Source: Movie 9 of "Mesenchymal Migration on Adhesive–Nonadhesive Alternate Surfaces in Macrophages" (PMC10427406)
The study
The authors place freshly isolated mouse peritoneal macrophages on glass patterned with adhesive regions (fibronectin, FN) and nonadhesive regions (PEG, a protein-repelling coating), film them, and test how actin structures and myosin IIA affect their behaviour.

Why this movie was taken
It is part of the drug tests on myosin IIA. Three labelled parts play side by side. Part I (left, myosin inhibited): Y27632, a ROCK inhibitor (top), and Blebb, blebbistatin, a myosin II ATPase inhibitor (bottom), each as a close-up and a wide field on stripes. Part II (middle): the same two drugs on pure PEG, with no FN. Part III (right, myosin activated): PGE2, a Rho-ROCK activator (top), and CalyA, calyculin A, a phosphatase inhibitor (bottom), again as close-up and wide field. Cells are in grey transmitted-light (DIC-like) contrast; red is taken to be dye-labelled FN, and unlabelled gaps are PEG. In the related figure, FN stripes are 20 µm wide and PEG gaps 40 µm. There is no untreated panel. Clocks are in minutes, start at 0 and end at different times in different panels (about 185 to 500 min). Scale bars differ: 5 or 10 µm in stripe close-ups, 20 µm on some other panels.

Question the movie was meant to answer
How do drugs that inhibit or activate myosin IIA affect macrophage shape and movement on FN-PEG stripes, and how do cells given the inhibitors behave on PEG alone?

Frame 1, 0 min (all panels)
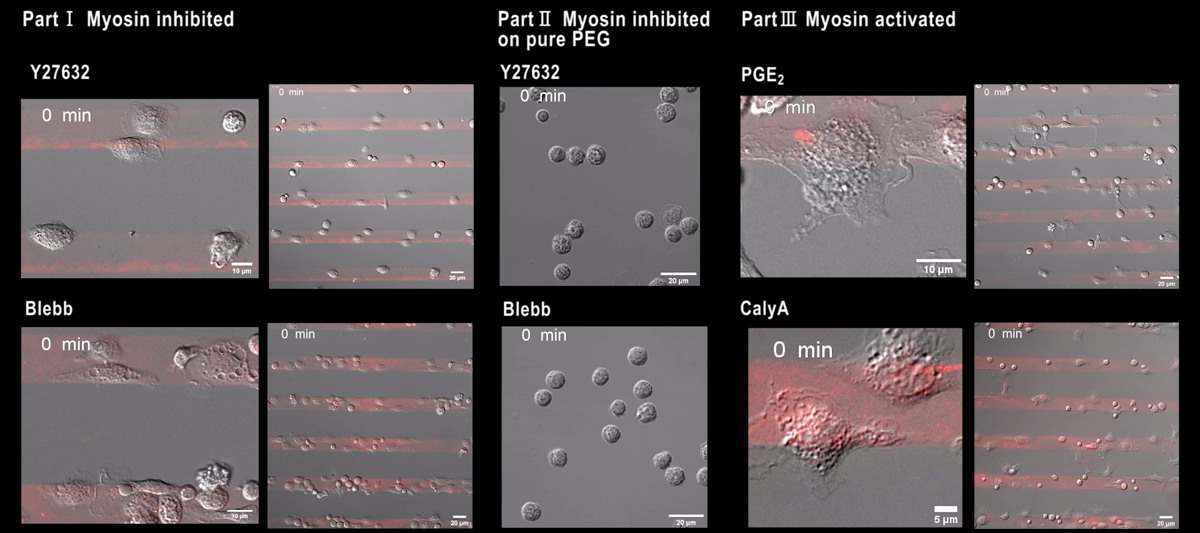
These mouse peritoneal macrophages move by balancing two actin machines. Branched actin polymerisation pushes a thin lamella outward, while myosin IIA pulls on actin filaments, retracting edges and loading the integrin adhesions that grip fibronectin. PEG repels protein and so offers integrins little to hold, which makes each stripe border a test of whether a cell can protrude without firm anchorage. Y27632 blocks ROCK, which normally promotes myosin light chain phosphorylation; blebbistatin stops the motor itself. Calyculin A should preserve phosphorylation, and PGE2 is used here to raise Rho-ROCK signalling, though both act on other pathways too.

At clock zero, adhesion already sorts the cells: in the wide fields most sit on or beside FN stripes, many still compact, although both activated fields already include cells whose processes cross a gap. On pure PEG nearly all are round and unspread, as expected without ligand, although one Y27632 cell already has a thin circular skirt, probably a weakly spread lamella. Two blebbistatin cells on the upper stripe already hold large vacuole-like compartments. In both myosin-activated close-ups, a spread cell anchored on FN sends thin, irregular processes over PEG, so the border does not strictly block protrusion. These could be advancing or be left by retraction; one frame cannot say. Because time since drug addition is unknown and there is no untreated panel, these shapes are starting points, not drug effects.

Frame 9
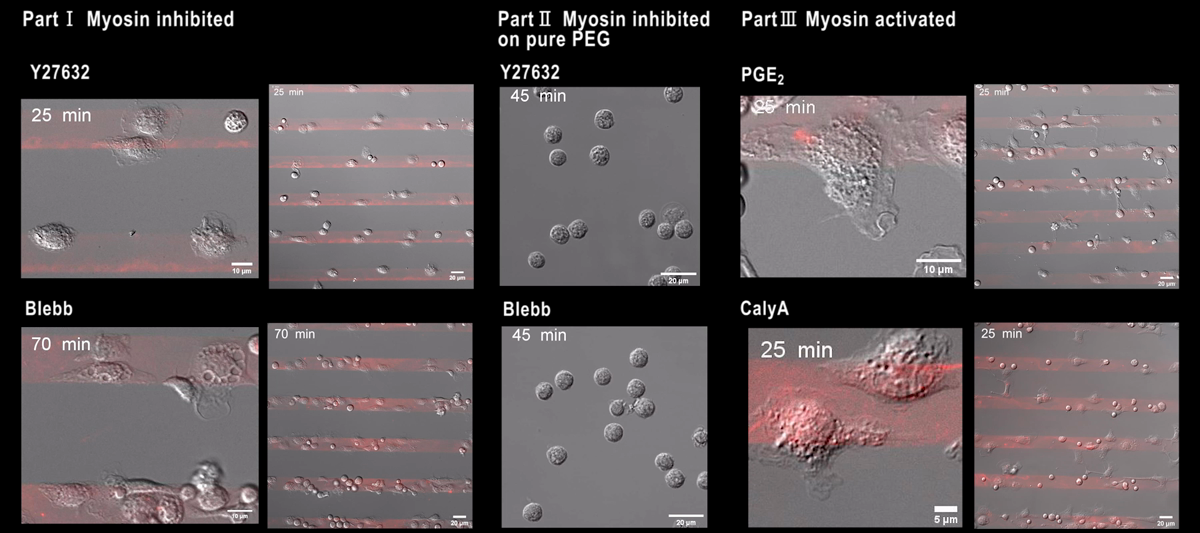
Adhesion to FN still holds most cell bodies in place, while their edges keep probing PEG. In the PGE2 close-up, the macrophage answers the earlier question with one process of each kind. Over 25 min the branched process on one side withdraws to a thin strand, probably a retraction fibre, while the neighbouring lamella lengthens across PEG and ends in a curled ruffle. The granular cell body narrows behind it, consistent with contraction focusing protrusion to one side. The CalyA cells also reshape their fringes over PEG, but their bodies barely move.

Inhibited cells stay dynamic too. The Y27632 cell at the lower stripe repeatedly folds and respreads, and by 70 min in blebbistatin a compact cell at the stripe border has flattened into a crescent, beside a fringed process reaching onto PEG. Actin-driven protrusion therefore continues with these inhibitors present.

On pure PEG, nearly all cells remain round at 45 min. Some Y27632 cells separate without visibly spreading, so drift could explain their displacement.

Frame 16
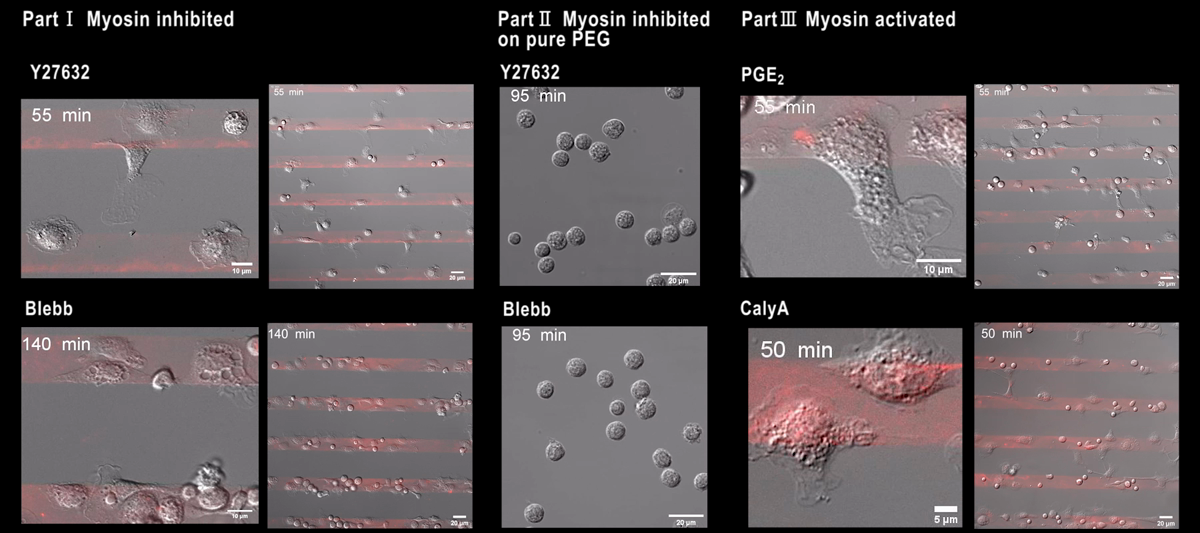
Macrophages now commit cytoplasm, not just thin edges, to PEG while keeping a hold on FN. In Y27632, a cell at the upper stripe's border has sent a faint lamella halfway across the gap by 40 min. By 55 min it spans about 70% of the gap, with the granular body drawn into a funnel behind it and a thin tail still along the border. Protrusion onto PEG therefore does not require full ROCK activity, and the FN attachment probably provides the anchorage. The PGE2 cell does much the same: its curled tip opens into a broad sheet, granules fill the stalk, and a new side lobe unfurls by 55 min. From about 40 min its tip also touches or overlaps the ruffling lamella of a neighbour that reaches in from the opposite stripe, so PEG may not be its only support.

The blebbistatin lamella, sent out by a vacuolated cell, is transient. It lengthens over PEG from 85 to 110 min, carrying vacuoles into its stalk, then shrinks to a low fringe by 125 min. Such retraction could reflect membrane tension and actin disassembly, or residual myosin activity. CalyA cells fold and respread their fringes, but stay based on FN.

On pure PEG, nearly all cells remain round at 95 min; the one with a circular skirt stays weakly spread without polarising. Newcomers settle into the Y27632 field from above focus, strengthening the case for passive drift.

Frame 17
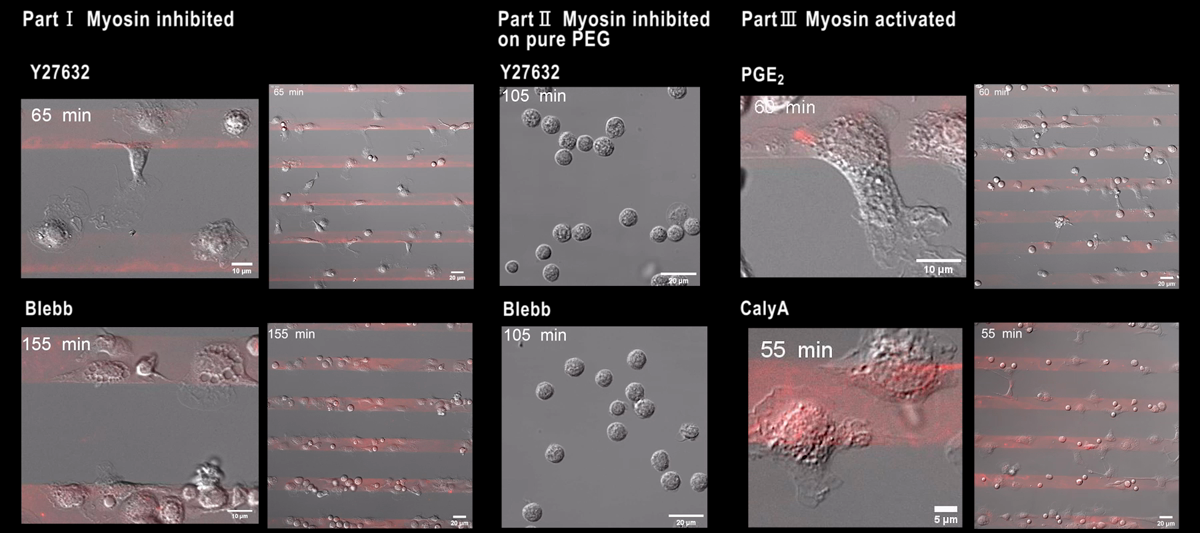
Macrophages keep their bodies anchored near FN while lamellae over PEG spread sideways and change shape. In Y27632, the upper cell keeps its sheet over the gap at 65 min, but the sheet has become very thin and has swung sideways, so only its folded margin and the granular neck stand out. A fine straight strand beside the neck is probably a retraction fibre left where an earlier edge pulled in. Meanwhile its lower-left neighbour unfurls a ruffled lamella over PEG, so the fronts of two cells now approach each other in the gap. The PGE2 cell narrows its broad tip and pulls a side lobe into a hooked arm, but its granular stalk still extends from FN. CalyA again remodels its fringe without moving its base. In blebbistatin, the vacuolated upper-stripe cell spreads a faint ruffled skirt onto PEG again, so its earlier withdrawal was one turn of a protrusion cycle.

On pure PEG, the Y27632 cell with the circular skirt stays flattened at 105 min, which suggests weak spreading without polarity. Its neighbours stay round while their clusters rearrange, consistent with drift.

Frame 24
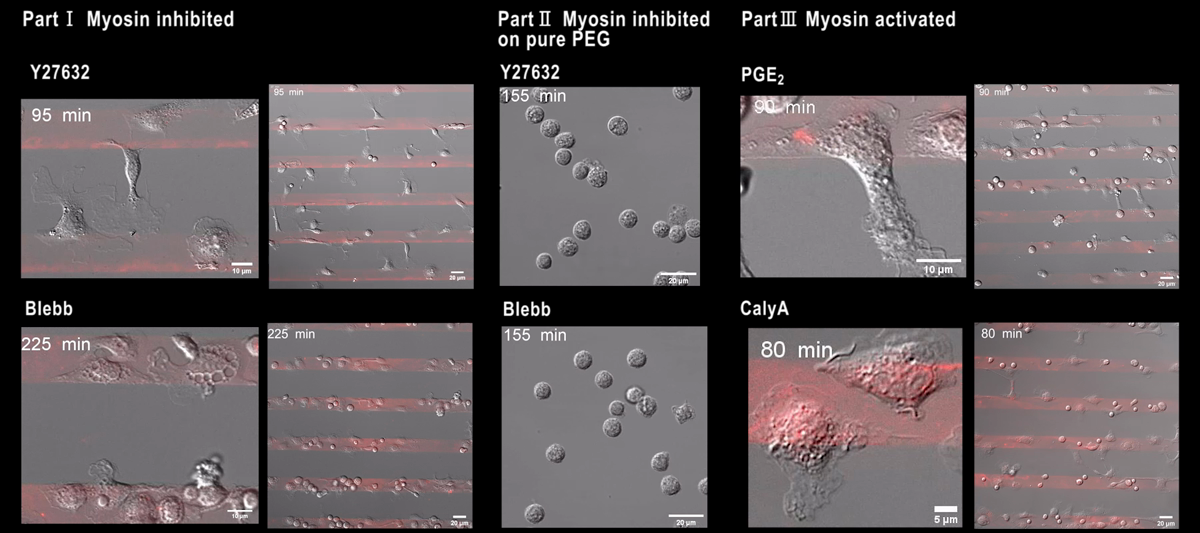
Macrophages with ROCK inhibited now bridge PEG with their fronts and bring their bodies after them. In Y27632, the upper cell's thin lamella reaches the opposite FN border by about 75 min and stays there as a broad fan. By 95 min its granular body has slid off the first FN border into the gap, and its broad attachment has narrowed to a curved tail. The front may now gain grip on new FN, so advance outpaces rear release. In the untreated paper movie, a macrophage likewise reaches the next stripe and crosses with a trailing tail, so this step is not special to the drug. The lower-left neighbour draws its body up into a cone behind a wide lamella. The wide field agrees: cell area over PEG has roughly doubled since 0 min, and cells drawn out over the gaps are now common.

The PGE2 cell resorbs its hooked arm by 80 min and keeps its granular stalk on PEG, so one process persists while its rival is lost. In CalyA, the upper cell withdraws its domed mass from PEG and flattens along FN, but the lower cell's fringe thickens over PEG.

The blebbistatin skirt largely retracts by 200 min while spread bodies stay on FN, although a small compact cell crawls along the stripe. On pure PEG, a few cells roughen their surfaces, but none elongates.

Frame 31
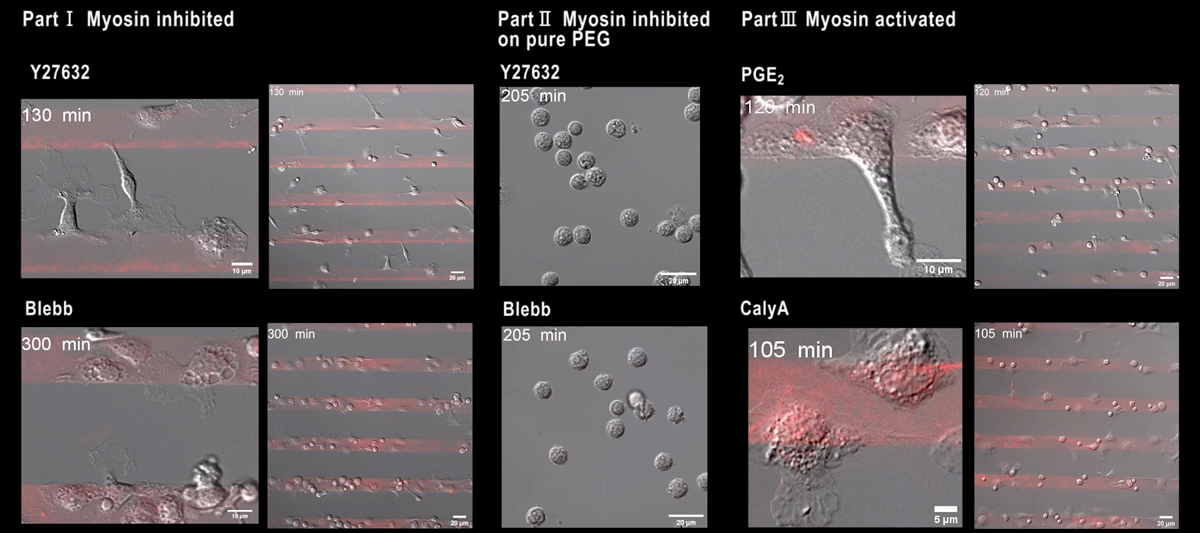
Macrophages on PEG now draw out into columns and stalks, keeping a foothold on FN. In Y27632, the upper cell's tail straightens into a thin tether by 130 min but still holds the first FN border, while its lamella laps onto the opposite FN stripe. The cell is therefore held at both ends, with its body over PEG between them. Its lower-left neighbour stretches from a cone into a column, with its base on FN and a flared head over PEG. Slow rear release alongside continued protrusion fits weakened contractility: Y27632 lengthens the trailing ends of human monocytes, and macrophages lacking RhoA and RhoB retract tails poorly (PMC4848558).

The PGE2 stalk instead narrows steadily, and its ragged tip shrinks to a bulb by about 100 min while the main body stays on FN. Actomyosin contraction would explain this, though reduced protrusion could contribute. In CalyA, the upper cell domes up by 90 min, flattens by 95–100 min and domes again by 105 min, as if contraction and spreading alternate; the lower cell keeps ruffling over PEG.

Blebbistatin cells again extend lamellae from both stripes without moving their spread bodies off FN. On pure PEG, cells stay largely round, though a second weakly spread Y27632 cell appears at the field's edge by 185 min.

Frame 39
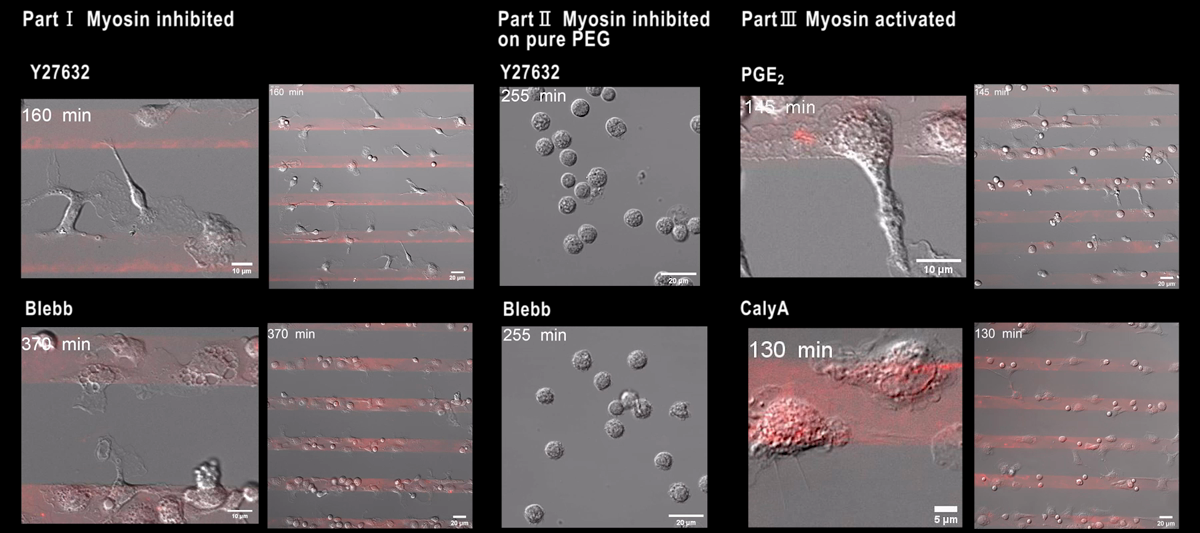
Retraction and protrusion now part ways between cells. In CalyA, the lower macrophage keeps a fringe reaching some 16 µm over PEG until 115 min, then loses almost all of it within 5 min. By 125 min its granular body has gathered onto FN, and a few thin strands remain on PEG, probably retraction fibres still held at weak attachments. So quick a collapse toward the anchored body fits strong actomyosin pulling, which calyculin A should favour, though similar withdrawals occurred under inhibitors. The PGE2 stalk narrows further but is not resorbed, and its tip still lies beside a ruffling lamella that probably belongs to the neighbour.

In Y27632, the upper cell's body moves slowly toward the opposite stripe, stretching its tether rather than releasing it from FN. Its lower-left neighbour splits its flared head into branches, one of which reaches the upper FN border as a faint process before thinning by 160 min, as if competing fronts are poorly restrained by contraction.

In blebbistatin, the lower-stripe cell's lamella stands on a narrow stalk and rolls up part of its edge, while a vacuolated upper-stripe cell straddles the border, edging its body onto PEG. On pure PEG, cells only rearrange and stay largely round, apart from a few flattened or ragged ones, so inhibition alone still does not replace an FN foothold.

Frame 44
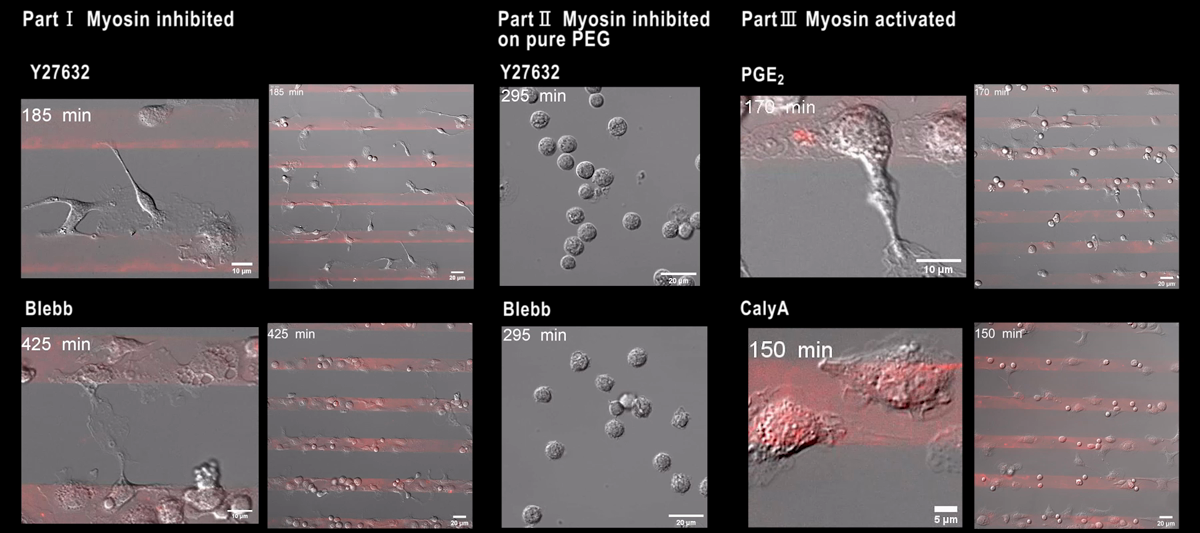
Macrophages in blebbistatin now bridge a whole PEG gap, meeting from both sides. The lower-stripe cell supplies most of the reach: its stalk lengthens and its terminal lamella crosses about three quarters of the gap by 385–400 min. The vacuolated upper-stripe cell first gathers its fold into a short stalk, then puts out a small lobe at 400 min. The two fronts touch or overlap by 410 min, and by 425 min the join is narrower. Actin protrusion probably supplies the reach, with an FN foothold at each end; contact or overlap is visible, but fusion cannot be inferred.

In Y27632, the tethered cell advances only a few micrometres, held between its tail on one FN stripe and its lamella on the other. Its branched neighbour keeps several arms, while the cell to its right gathers and then flattens again near the lower stripe.

The PGE2 stalk's thick portion shortens toward FN, and by 170 min its tip frays into short strands where it meets the neighbour's lamella. These may be retraction fibres or ruffles of either cell. In CalyA, the upper cell elongates along its FN border with a ruffled edge over PEG, so its doming was reversible, and the collapsed lower cell starts a small new fringe.

Cells on pure PEG still stay mostly round.

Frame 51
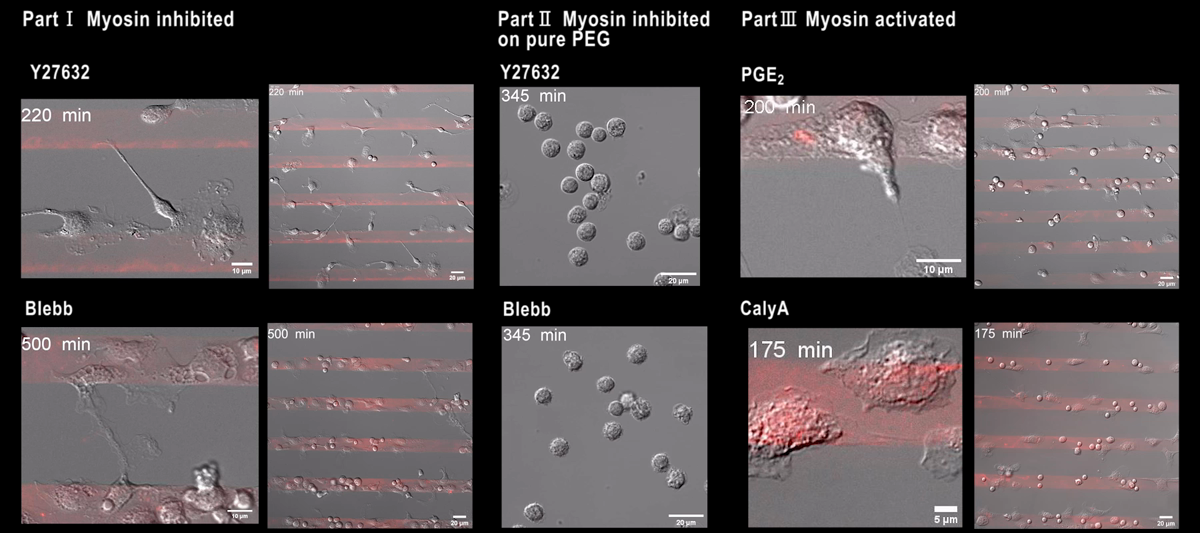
Tension finally beats the outer attachment of the PGE2 cell. Its stalk thins but holds its length until about 185 min. By 190 min its tip is parting from the neighbour's lamella, and by 200 min it has recoiled to a stub near FN, trailing a faint strand. The neighbour's lamella stays behind and keeps ruffling, so the end that gave way was a contact with that cell, a weak hold on PEG, or both. Actomyosin pulling probably drives the recoil, with elastic tension contributing. In the CalyA wide field, a gap-spanning bridge similarly breaks between 150 and 155 min, and its two parts withdraw toward opposite stripes.

The Y27632 cell, by contrast, keeps its tether on FN through 220 min while its body shifts about 7 µm further along the opposite FN border, so the front still moves but the rear does not let go. In the untreated paper movie a crossing cell freed a similar tail within about 45 min of reaching the new stripe, which supports slowed rear release here. Its branched neighbour resorbs arms and gathers its granular body by the lower stripe, so branching was reversible.

In blebbistatin, the bridge persists for another 75 min and straightens into a slender strand, suggesting tension between its FN footholds, while a small lamella flares from its side. The upper CalyA cell raises a broad ruffled lamella over PEG, so protrusion continues there too. Cells on pure PEG stay mostly round.

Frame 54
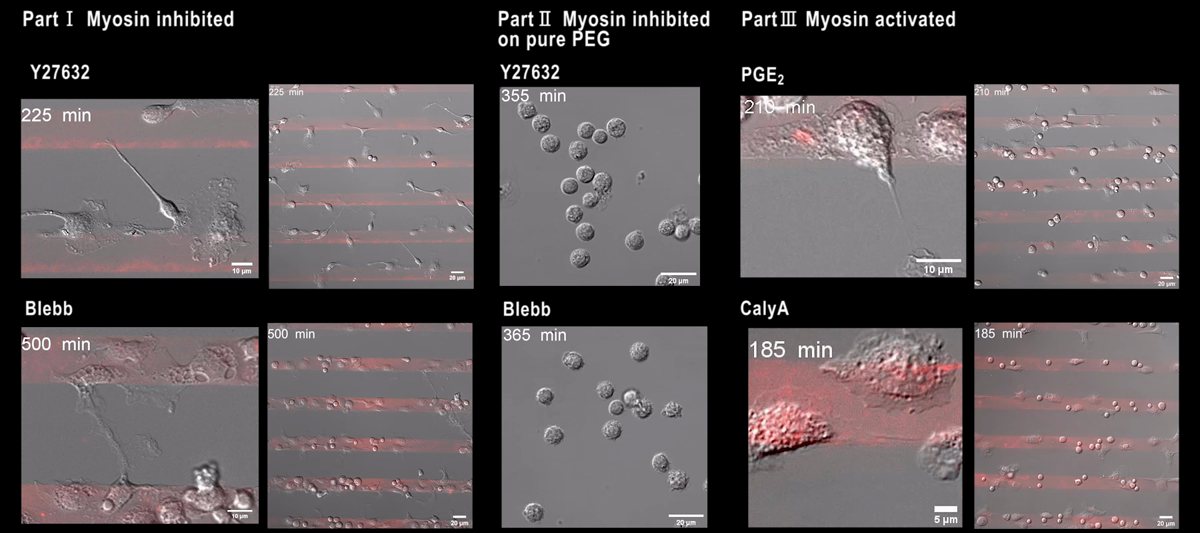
Contraction toward FN now outweighs protrusion in the PGE2 cell and part of the CalyA close-up. The PGE2 macrophage draws in its remaining stub between 200 and 210 min: the knobbly bulb smooths into a short taper, and a fine, straight strand runs from it over PEG toward the neighbour it has left. Because the strand becomes clearer as the cytoplasm withdraws, it is probably a retraction fibre held under tension by a leftover attachment, although a new filopodium cannot be excluded. In CalyA, the lower-left cell pulls back most of the fold it had put over PEG, leaving a small fringe beside its compact body, and the cell at the right edge thickens and rounds. Strong actomyosin pulling would explain this, but the upper cell keeps a ruffled margin over PEG and spreads a lamella on FN.

The Y27632 cell's FN tether, now roughly 35 µm long, persists over 5 min, while its ragged right-hand neighbour remodels its margin. On pure PEG, cells still stay mostly round under either inhibitor. The blebbistatin stripe panels have stopped at 500 min, so their unchanged bridge says nothing more about its stability.

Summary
Macrophages move by balancing actin protrusion against actomyosin pulling, and fibronectin (FN) supplies the grip. At 0 min, most cells in the stripe fields sat on or beside FN. With ROCK inhibited by Y27632, one cell sent a lamella halfway over PEG by 40 min, reached the opposite FN border by about 75 min and moved its body into the gap by 95 min. It still trailed a thin tether, roughly 35 µm long, from the first stripe at 225 min, probably because weak contraction slowed rear release. In blebbistatin, lamellae came and went until a long process from one stripe met a short lobe from the other at 410 min; the bridge lasted to 500 min. The PGE2 cell extended over PEG by 55 min and touched or overlapped a neighbour's lamella, but its stalk narrowed by 120 min, recoiled by 200 min and left a fine strand. In CalyA, one cell's PEG fringe collapsed between 115 and 120 min, and close-up bodies stayed mainly on FN. On pure PEG, inhibited cells stayed mostly round to about 355–365 min, though a few roughened or spread weakly.

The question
Partly answered. Inhibited cells formed long tails, branches and bridges and could put their bodies over PEG (Y27632 95–225 min; blebbistatin partly, from about 355 min). The Y27632 wide field agrees: cell area over PEG rose from about 5% to 12% while many cells became elongated. The blebbistatin field changed little (about 3%). In the activated panels, cells protruded early and some later withdrew toward FN (PGE2 120–210 min; CalyA fringe 115–120 min and a wide-field bridge broken at 150–155 min). Cell area over PEG fell from about 12% to 8% with PGE2 and stayed near 5% with CalyA. On PEG alone, inhibited cells rarely spread and none visibly elongated (0–365 min), so FN appears necessary for the elongated shapes. In the paper's untreated movie, a macrophage also stretched across a gap but released its tail within about 45 min of reaching new FN. The Y27632 cell had not done so about 150 min after contact. This supports, from one cell each, a rear-release defect, as seen in ROCK-inhibited monocytes (PMC4848558). But retraction occurred under inhibitors and protrusion under activators, and durations differ. Without matched untreated cells or a measure of myosin activity, the movie cannot show that myosin IIA was responsible.

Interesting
1. The blebbistatin bridge (410–500 min) straightened with time. It may be a tensed link between two cells, or merely overlapping processes. Spanning is clear; junction and tension are uncertain. Two-colour membrane labels would test contact, and laser cutting would test tension.

2. Some blebbistatin cells held large vacuole-like compartments from 0 min, and some entered a lamella's stalk at 110 min. These could be macropinosomes, swollen endosomes or drug or light stress; blue light makes blebbistatin toxic to monocytes (PMC4848558). The compartments are clear, their identity is not. Since they precede filming, they cannot be dated to the drug. Fluid-phase dextran, LAMP1 staining and inactive blebbistatin enantiomer with matched illumination would help.

3. The PGE2 cell extended for about an hour, then slowly lost its stalk, letting go beside a neighbour's lamella. Loss of that contact, ordinary protrusion cycles or changing signalling could explain it. In RAW macrophages PGE2 raises cAMP through EP2/EP4 receptors, and in dendritic cells a cAMP–PKA–RhoA route dissolves podosomes (PMC7907432), so adhesion could weaken as contraction rises. Confidence is low for one cell. RhoA and cAMP biosensors, receptor blockers, isolated cells and vehicle controls would discriminate.

